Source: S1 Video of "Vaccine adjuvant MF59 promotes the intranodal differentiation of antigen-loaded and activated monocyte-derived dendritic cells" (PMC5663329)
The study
The authors immunize mice (C57BL/6 background) with the self-fluorescent protein phycoerythrin (PE) as a model antigen, with or without the oil-in-water vaccine adjuvant MF59, and study antigen and antigen-presenting cells in the draining lymph node.

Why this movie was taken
It is the antigen-only recording, without adjuvant; a companion movie uses PE plus labelled MF59. PE was injected between the toes of the right leg, and the popliteal lymph node that drains this site was filmed in the living mouse by two-photon microscopy. Single panel. Red is PE fluorescence; blue is the collagen capsule of the lymph node. No green adjuvant label was injected. Snapshots are 15 s apart; the methods say imaging ran for 15 min from the injection, while the caption wording on this is ambiguous. No clock or scale bar is visible in the first and last frames, and the exact moment of injection relative to the first frame is not stated.

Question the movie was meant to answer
Does the PE signal in and around the draining lymph node change after injection, and if so, when and where?

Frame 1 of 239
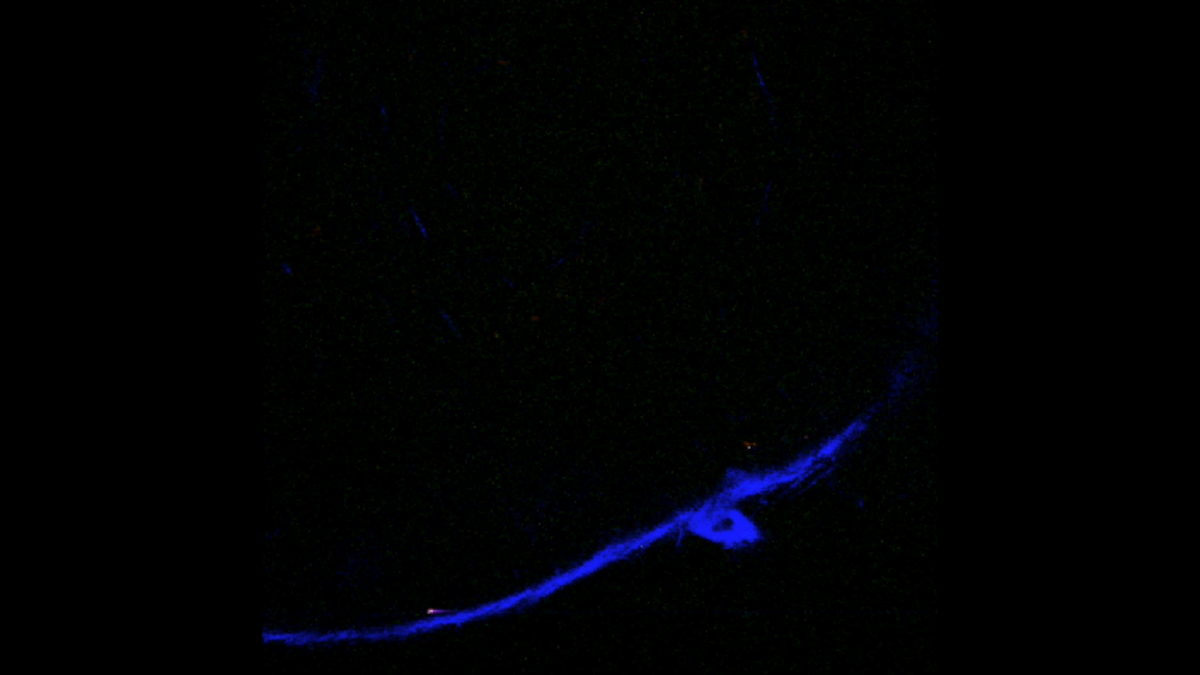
The popliteal lymph node filters lymph draining from the foot, and at this moment it holds no clear PE signal. Its collagen capsule forms a continuous curved wall, with the node's interior on the concave side, where a few short collagen fibres probably belong to the internal scaffold. Outside the capsule, a thick collagen collar surrounds a dark lumen, probably a vessel cut across; whether it is an afferent lymphatic or a blood vessel cannot be told yet.

In lymph nodes generally, afferent lymphatics pierce the capsule and empty into the subcapsular sinus just beneath it, where macrophages sample the lymph. Soluble antigen can arrive from the skin within minutes, without being carried by migrating cells. PE is large, about 240 kDa, above the roughly 70 kDa limit usually given for the fine conduits into the cortex, so free PE would be expected to fill the sinus first and go deeper mainly with help from cells.

The recording tests whether PE alone reaches this node, and where it stays. No PE band lines the capsule and the collared lumen is empty. The few bright specks near the capsule appear in more than one channel, so they are probably autofluorescent cells or debris. This frame therefore serves as a near-baseline, though injection may already have occurred.

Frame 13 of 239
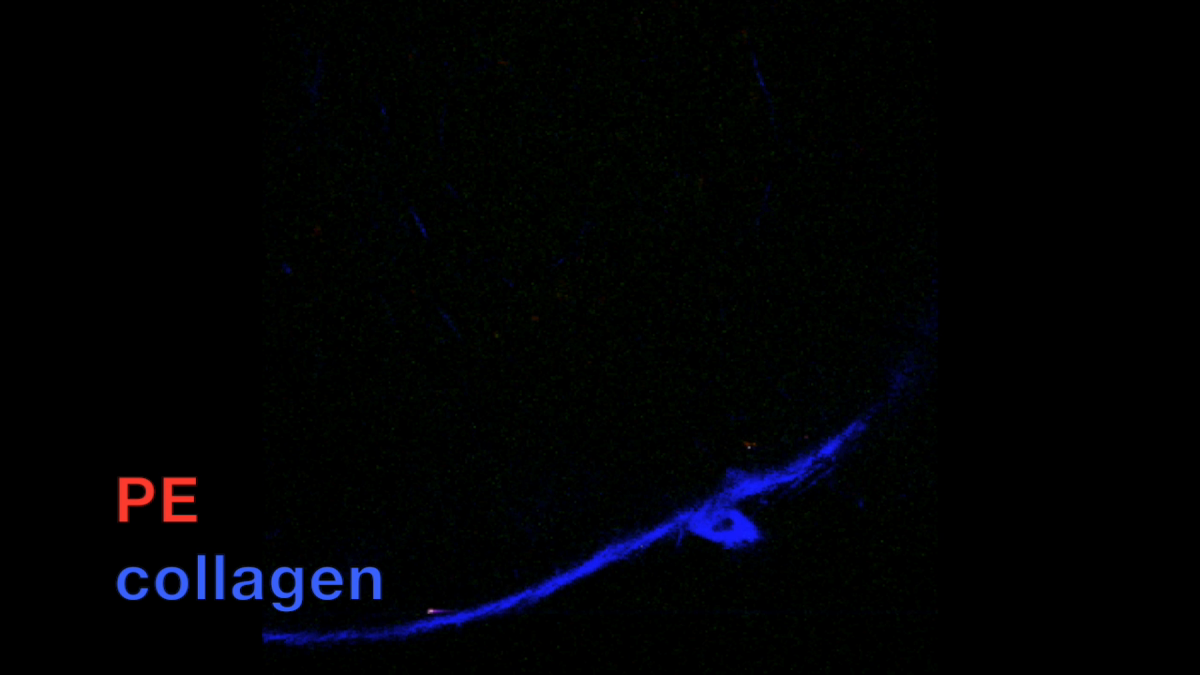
The node shows no change: PE is still not detectable under the capsule, in the collared lumen or in the interior, and the capsule and inner collagen fibres are exactly where they were. The specks beside the capsule are equally fixed in place and brightness, so there is no sign of antigen accumulating in them.

This stillness says little about how fast lymph delivers PE. Even the fine background grain looks the same while the labels fade in, so this is probably one snapshot held on screen, with little or no biological time passing. A living node would normally show at least slight motion from breathing and pulse, and fresh detector noise, between separate snapshots. The interval therefore cannot be read as a measured delay before PE arrives, nor as evidence that PE is being held at the injection site. The near-baseline still stands as the reference for any later signal.

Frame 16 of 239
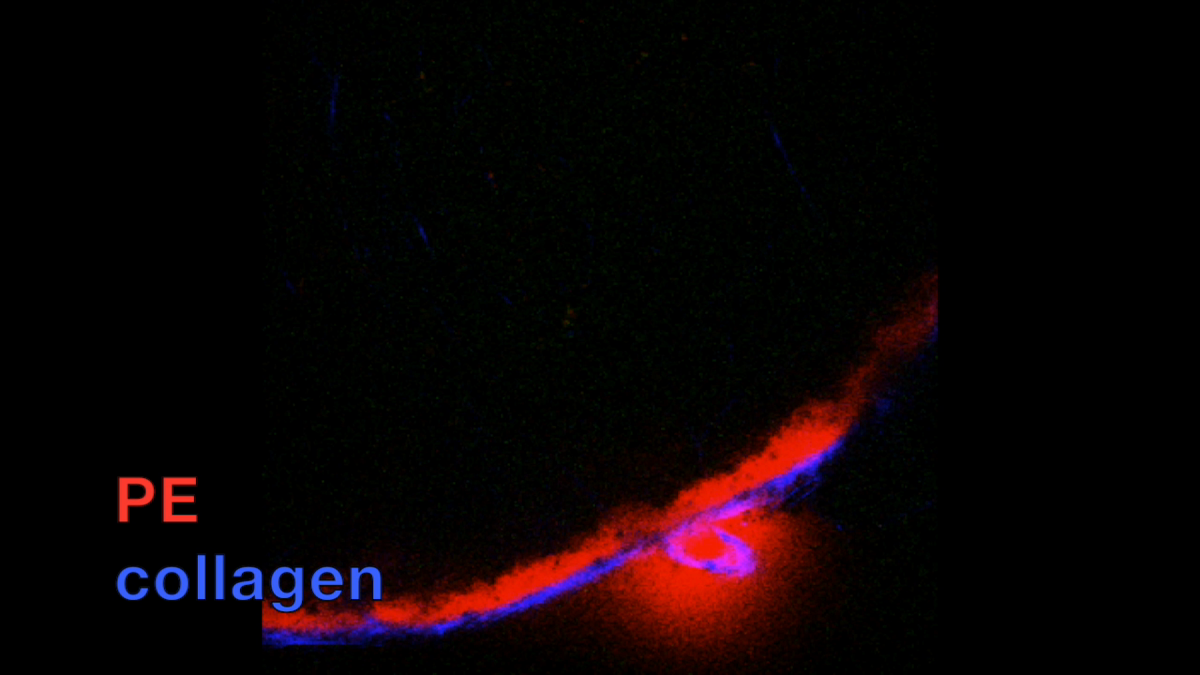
Lymph has now carried PE into the node and flooded the subcapsular sinus: a continuous PE band lines the inner face of the capsule. PE appeared between one displayed snapshot and the next, and such abrupt filling of the whole sinus fits free protein in flowing lymph far better than migrating skin cells, which generally need hours. The injection-to-arrival delay remains unknown, and the tissue has shifted enough between the two views to leave room for an unrecorded gap.

The collared lumen filled too, so it is probably an afferent lymphatic, though its opening into the sinus is not resolved. Its lumen looks wider and its wall thinner, perhaps from distension by injected fluid, but a different optical plane could explain this. The diffuse PE around it may be leakage or out-of-focus vessel.

Small dark gaps in the band are probably cells bathed in PE that have not taken it up. The band ends abruptly and the deeper cortex stays dark, consistent with the sinus floor holding back such a large protein.

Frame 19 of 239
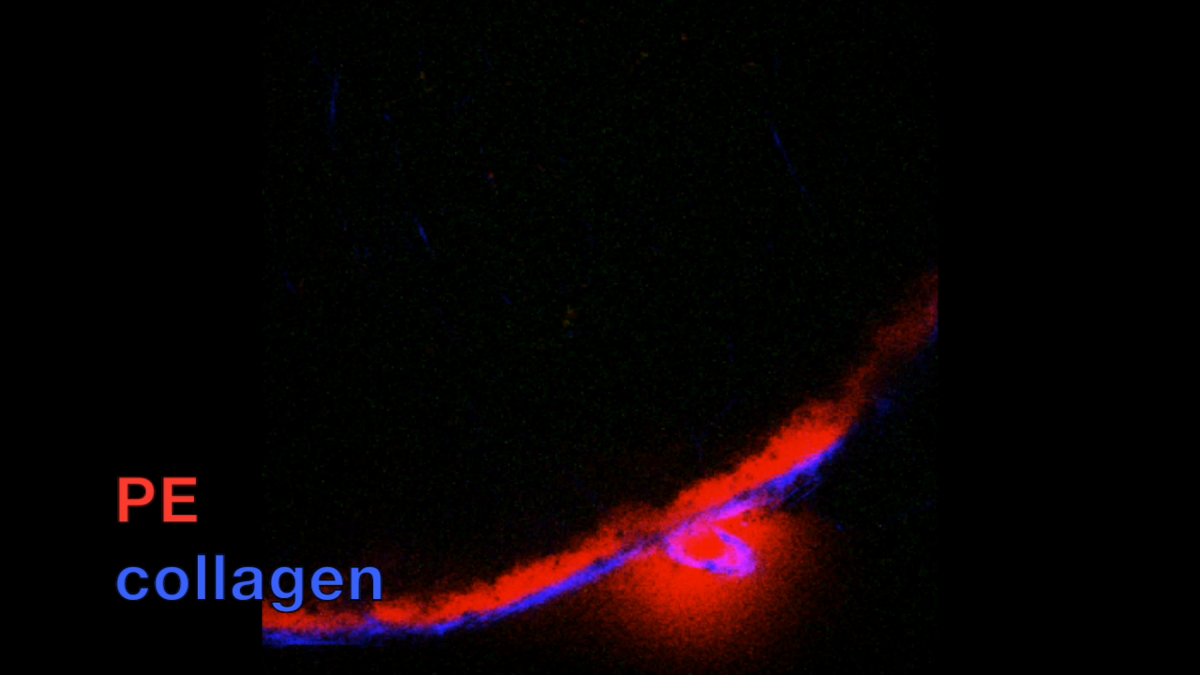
The node shows no new event: PE still fills the subcapsular sinus and the collared lumen, the cortex beneath stays dark, and the small unstained gaps in the band have not moved. Even the background grain repeats, so this is probably the same snapshot held on screen. It therefore cannot show that PE has reached a steady level, that lymph flow has stopped, or that the sinus floor has held PE back for any length of time.

The way the movie is built limits how fast PE can be said to have arrived. The first snapshot was held for 15 video frames, so 239 frames hold about 16 snapshots and 15 steps. A 15 min recording then gives steps of about 1 min rather than the stated 15 s, and the clock in the companion PE plus MF59 movie does advance 1 min for every 15 frames. PE thus reached the sinus within one step, probably about a minute, unless a gap around the injection separates the first two snapshots.

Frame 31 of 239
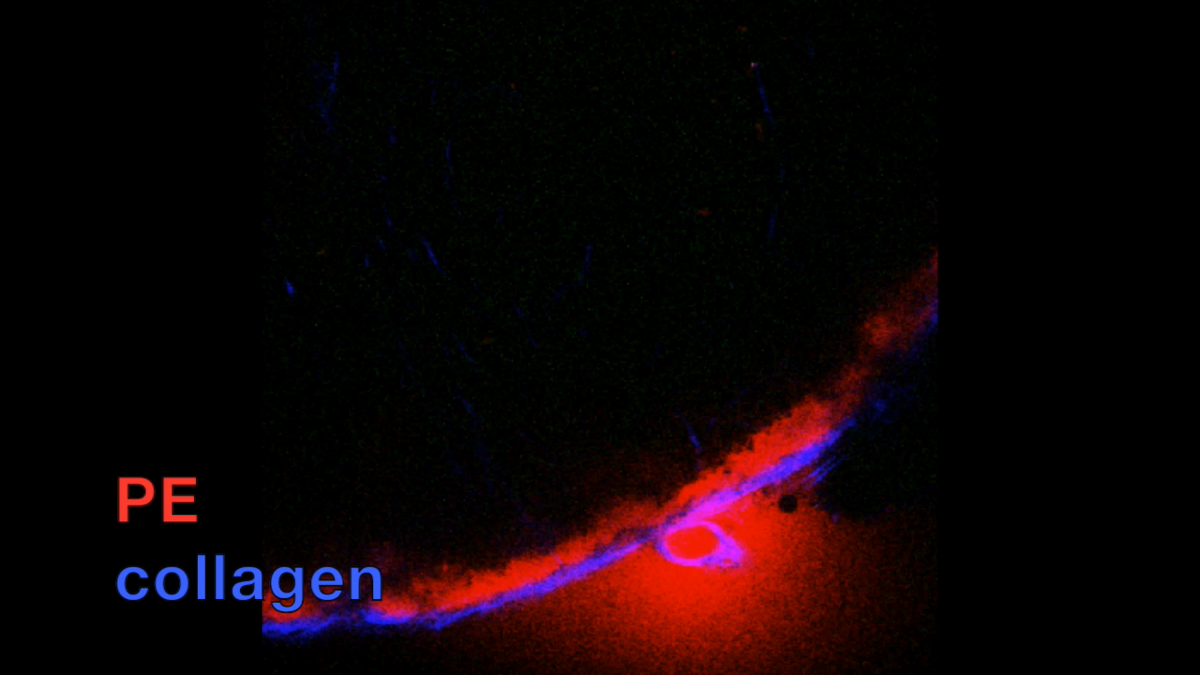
PE is now spreading through the tissue outside the node, while the cortex inside still largely excludes it. In a single step, the halo that surrounded the collared vessel has grown to fill much of the tissue beside the capsule; well away from the vessel, its signal rises more than fourfold. PE is probably leaking from this lymphatic, or from one nearby, and diffusing outward; pressure from the injection or surgical exposure could add to the leak. A sharp-edged round gap now stands out within the halo, probably a fat cell or lipid droplet that PE cannot enter. It suggests PE surrounds it in the focal plane, which favours leakage over out-of-focus glow.

The vessel lumen remains full. The sinus band is somewhat dimmer and more ragged along its inner edge, which could mean PE is washing through. However, new collagen fibres have come into view inside the node, so the imaging plane has shifted and neither washout nor uptake by sinus macrophages can be inferred.

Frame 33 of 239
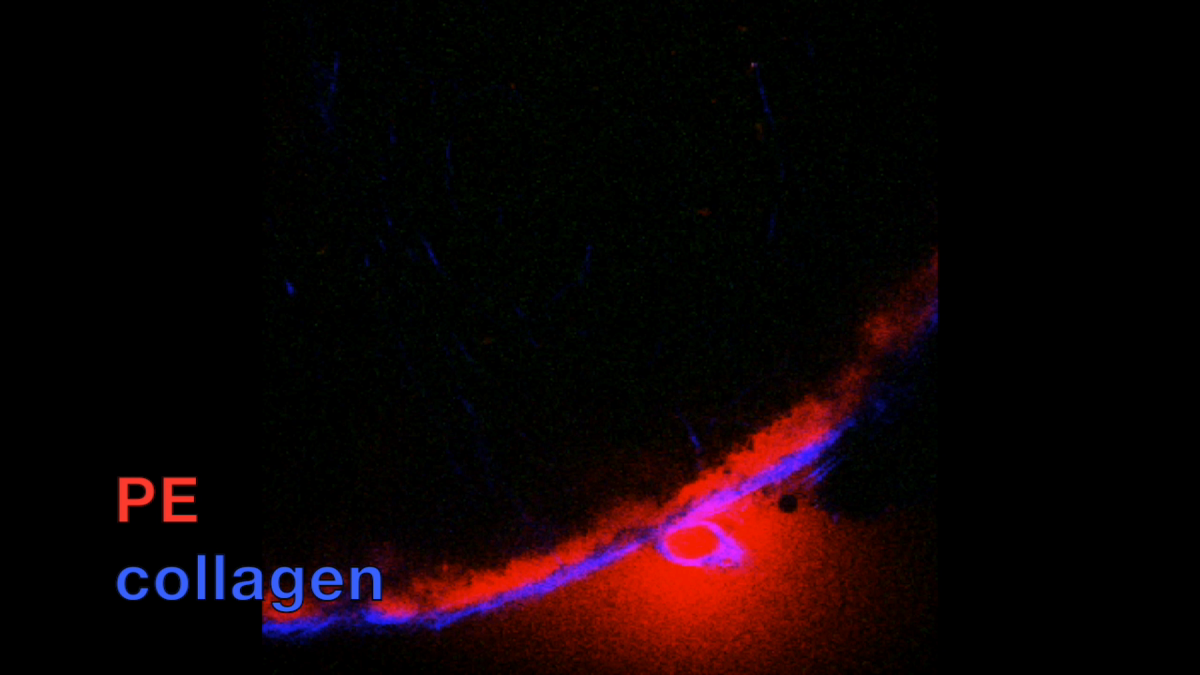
The node shows no new event: PE fills the collared vessel, the halo outside the capsule and the sinus band, while the cortex beneath stays dark. The gaps in the band, the round gap in the halo and the background grain are all unchanged, so this is probably the same snapshot still on screen. It cannot show whether the leak has slowed or whether sinus macrophages are holding PE.

The held view does refine where PE has gone. The halo is brightest around the vessel and fades with distance, as expected if PE leaks from there, although out-of-focus light from the vessel could add to this gradient. A pocket against the capsule, beyond the round gap, remains dark with a fairly distinct border. That pocket may be fat or another compartment PE has not entered.

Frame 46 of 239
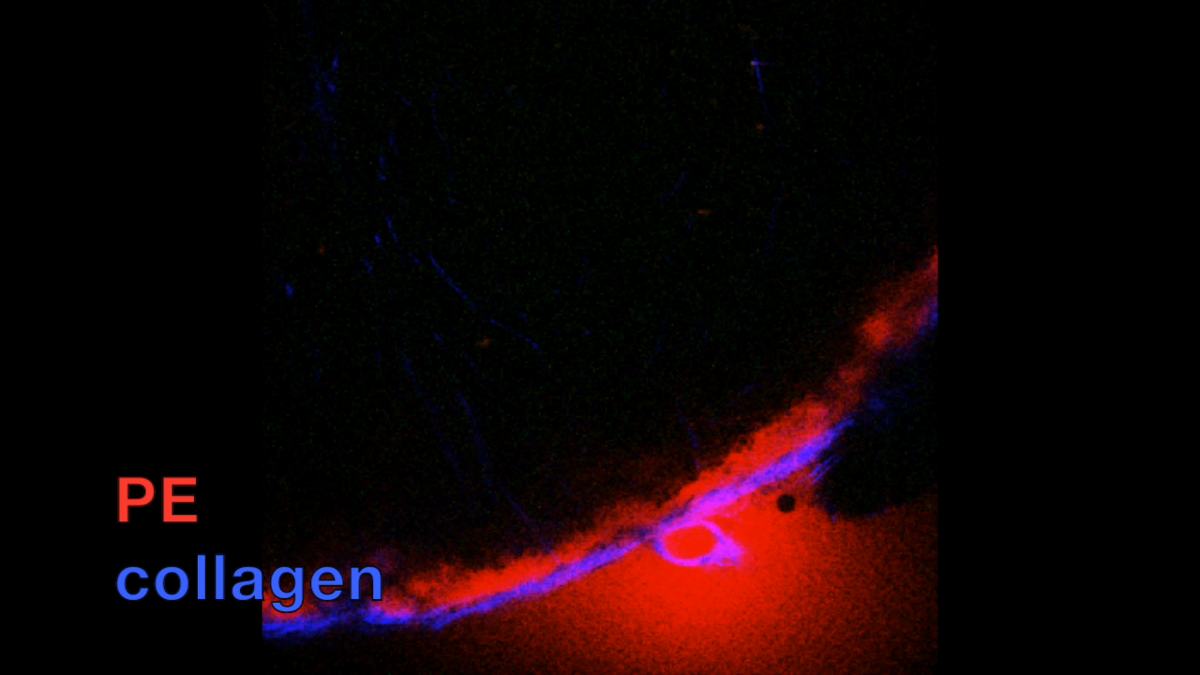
PE keeps accumulating outside the node, and inside it begins to fill the faint end of the sinus. In a single step, the halo has brightened and its bright core has widened away from the collared lymphatic, as expected if PE is still leaking and spreading through loose tissue. Fluid tracking up from the foot, or a leaking vessel out of plane, could also contribute. The signal near the lumen is nearly saturated, so the concentrations in vessel and tissue cannot be compared.

The round gap and the pocket against the capsule stay dark, and the pocket's edge stands out more sharply as PE builds up beside it. This supports a real barrier, perhaps a fat lobule, and argues against out-of-focus glow as the main source of the halo.

Beside that PE-free pocket, the sinus gains about two-thirds in signal, so PE there probably came along the sinus rather than across the adjacent capsule. The main band shows no clear further dimming, giving no support for washout. The deeper cortex remains dark, although shifting collagen fibres show the plane has moved slightly.

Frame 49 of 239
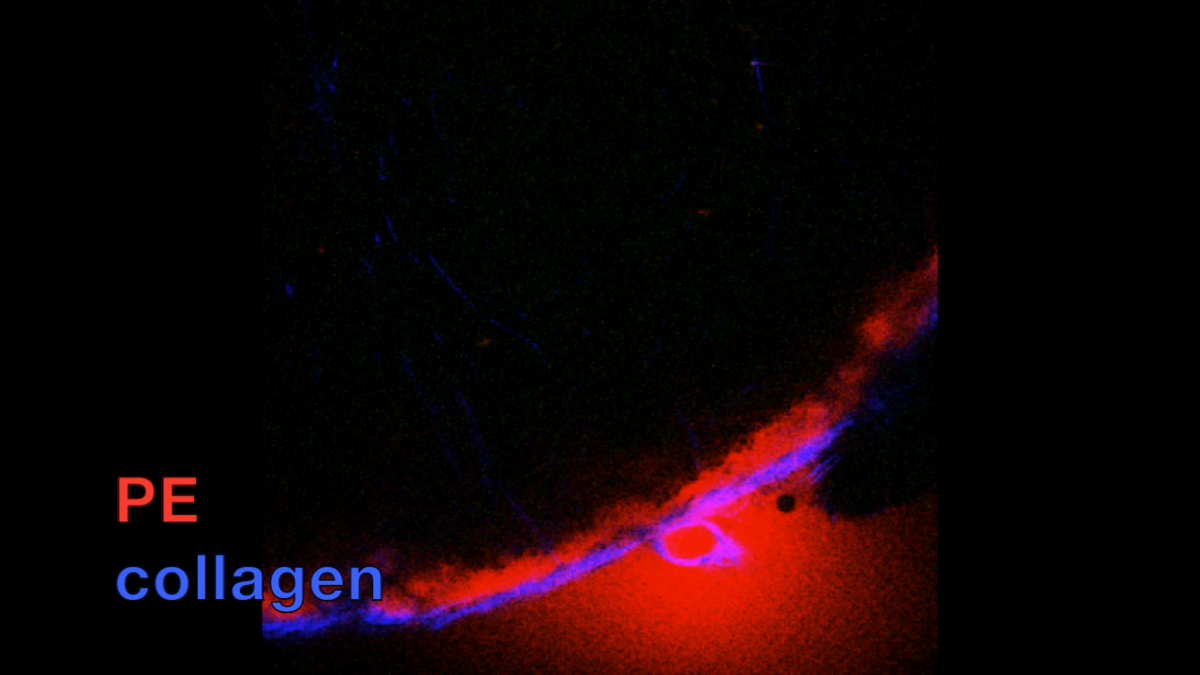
The node shows no new event: PE fills the sinus band, the collared lymphatic and the halo outside the capsule, and the round gap and the pocket against the capsule still exclude it. The cell-sized gaps and background grain also repeat, so this is probably the same snapshot held on screen. It cannot show that the leak has slowed or that the pocket's barrier has held for longer.

The held view does qualify my earlier statement that the band ends abruptly. Its inner edge is scalloped by small dark gaps, probably cells that exclude PE, and a faint PE haze reaches slightly past it into the outermost cortex near the lymphatic. This haze could be a little PE passing the sinus floor, but out-of-focus light from the curving sinus is at least as likely. Without distinct PE-filled cells or conduit-like strands there, it is not evidence of entry into the cortex, and the deeper cortex remains dark.

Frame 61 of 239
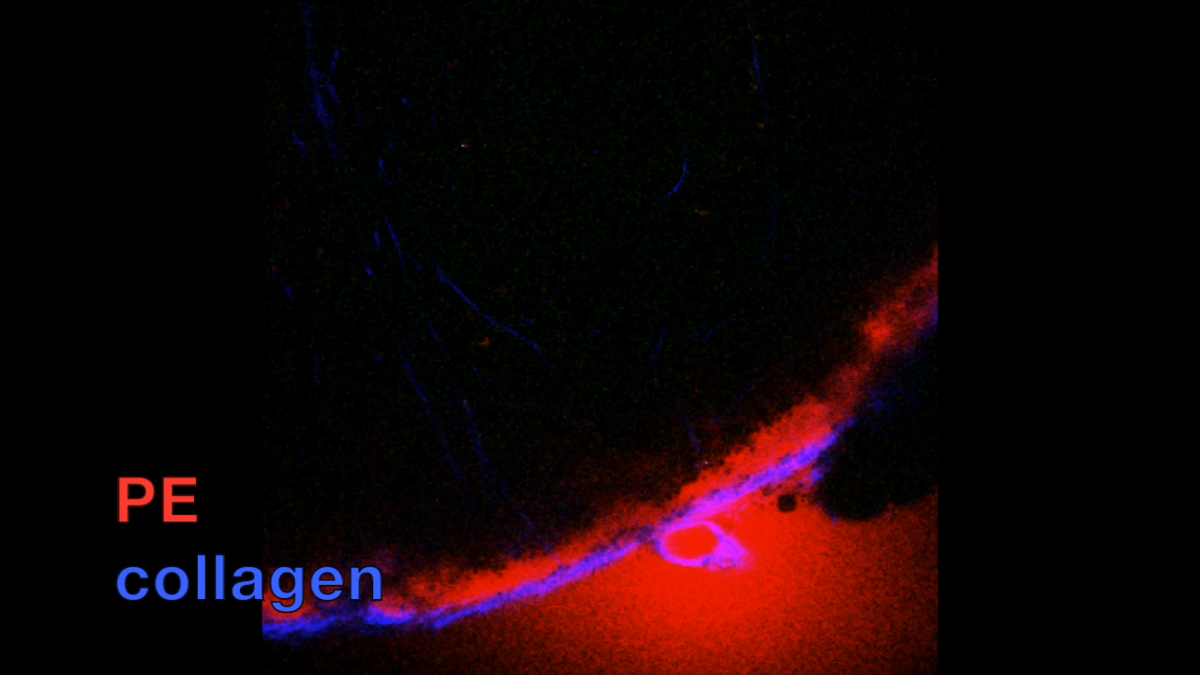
PE goes on building up in the tissue outside the node, and the gain is now mostly at the halo's outer parts. In a single step, the tissue next to the lymphatic barely gains while the far edge of the halo gains by more than half, consistent with continued leakage or inflow and outward spread. The area around the lymphatic was nearly saturated, however, so it may not report further gain.

With more PE against it, the pocket's edge now shows as smooth, rounded lobes, which strengthens the reading of plump fat cells surrounded by PE-rich fluid. The round gap is several times narrower than these lobes, so if it is a fat cell it may be cut near its edge; a smaller cell or a lipid droplet is equally possible.

Inside the node, the sinus band keeps its extent, and the faint haze beyond it has not clearly advanced into the cortex. That gives no sign of PE entering deeper, but collagen fibres have changed again with a slight focal shift, so small changes could be missed.

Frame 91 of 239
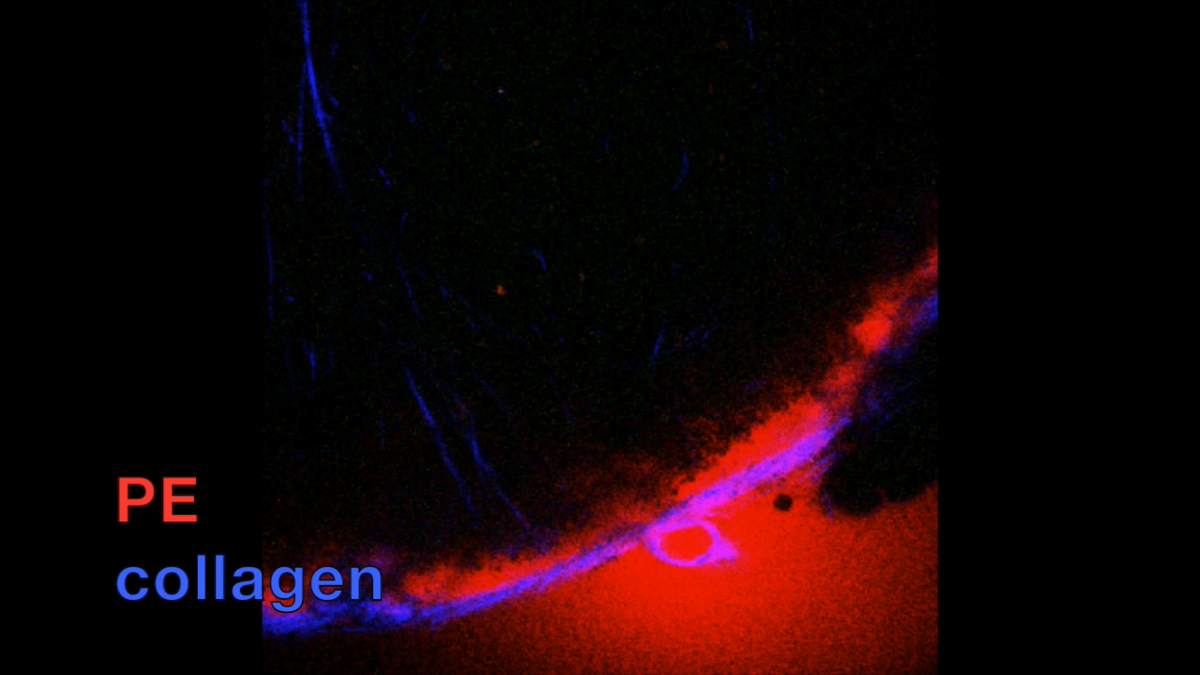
PE is filling the sinus more completely beside the fat-like pocket, the stretch that had been faint. A focal patch there brightens and broadens over two successive steps, and the link to the main band strengthens. Lymph is probably carrying more PE along the sinus, since the tissue just outside remains PE-free. However, at the opposite end of the sinus the band fades by about 40%, so a tilt of the node through the focal plane could contribute to both changes. The patch is wider than the small round gap, so it could be a widened sinus segment or a group of cells taking up PE; no cell outline decides this.

Outside the node, PE next to the lymphatic has stopped rising, while the outermost tissue still gains about a third, as expected from outward spread, though near-saturation limits the reading beside the vessel.

Faint, patchy PE past the sinus floor roughly doubles on average beside the main band. This could be early entry into the outermost cortex, but the shifted collagen fibres show a focal change that could produce it. The deeper cortex remains dark.

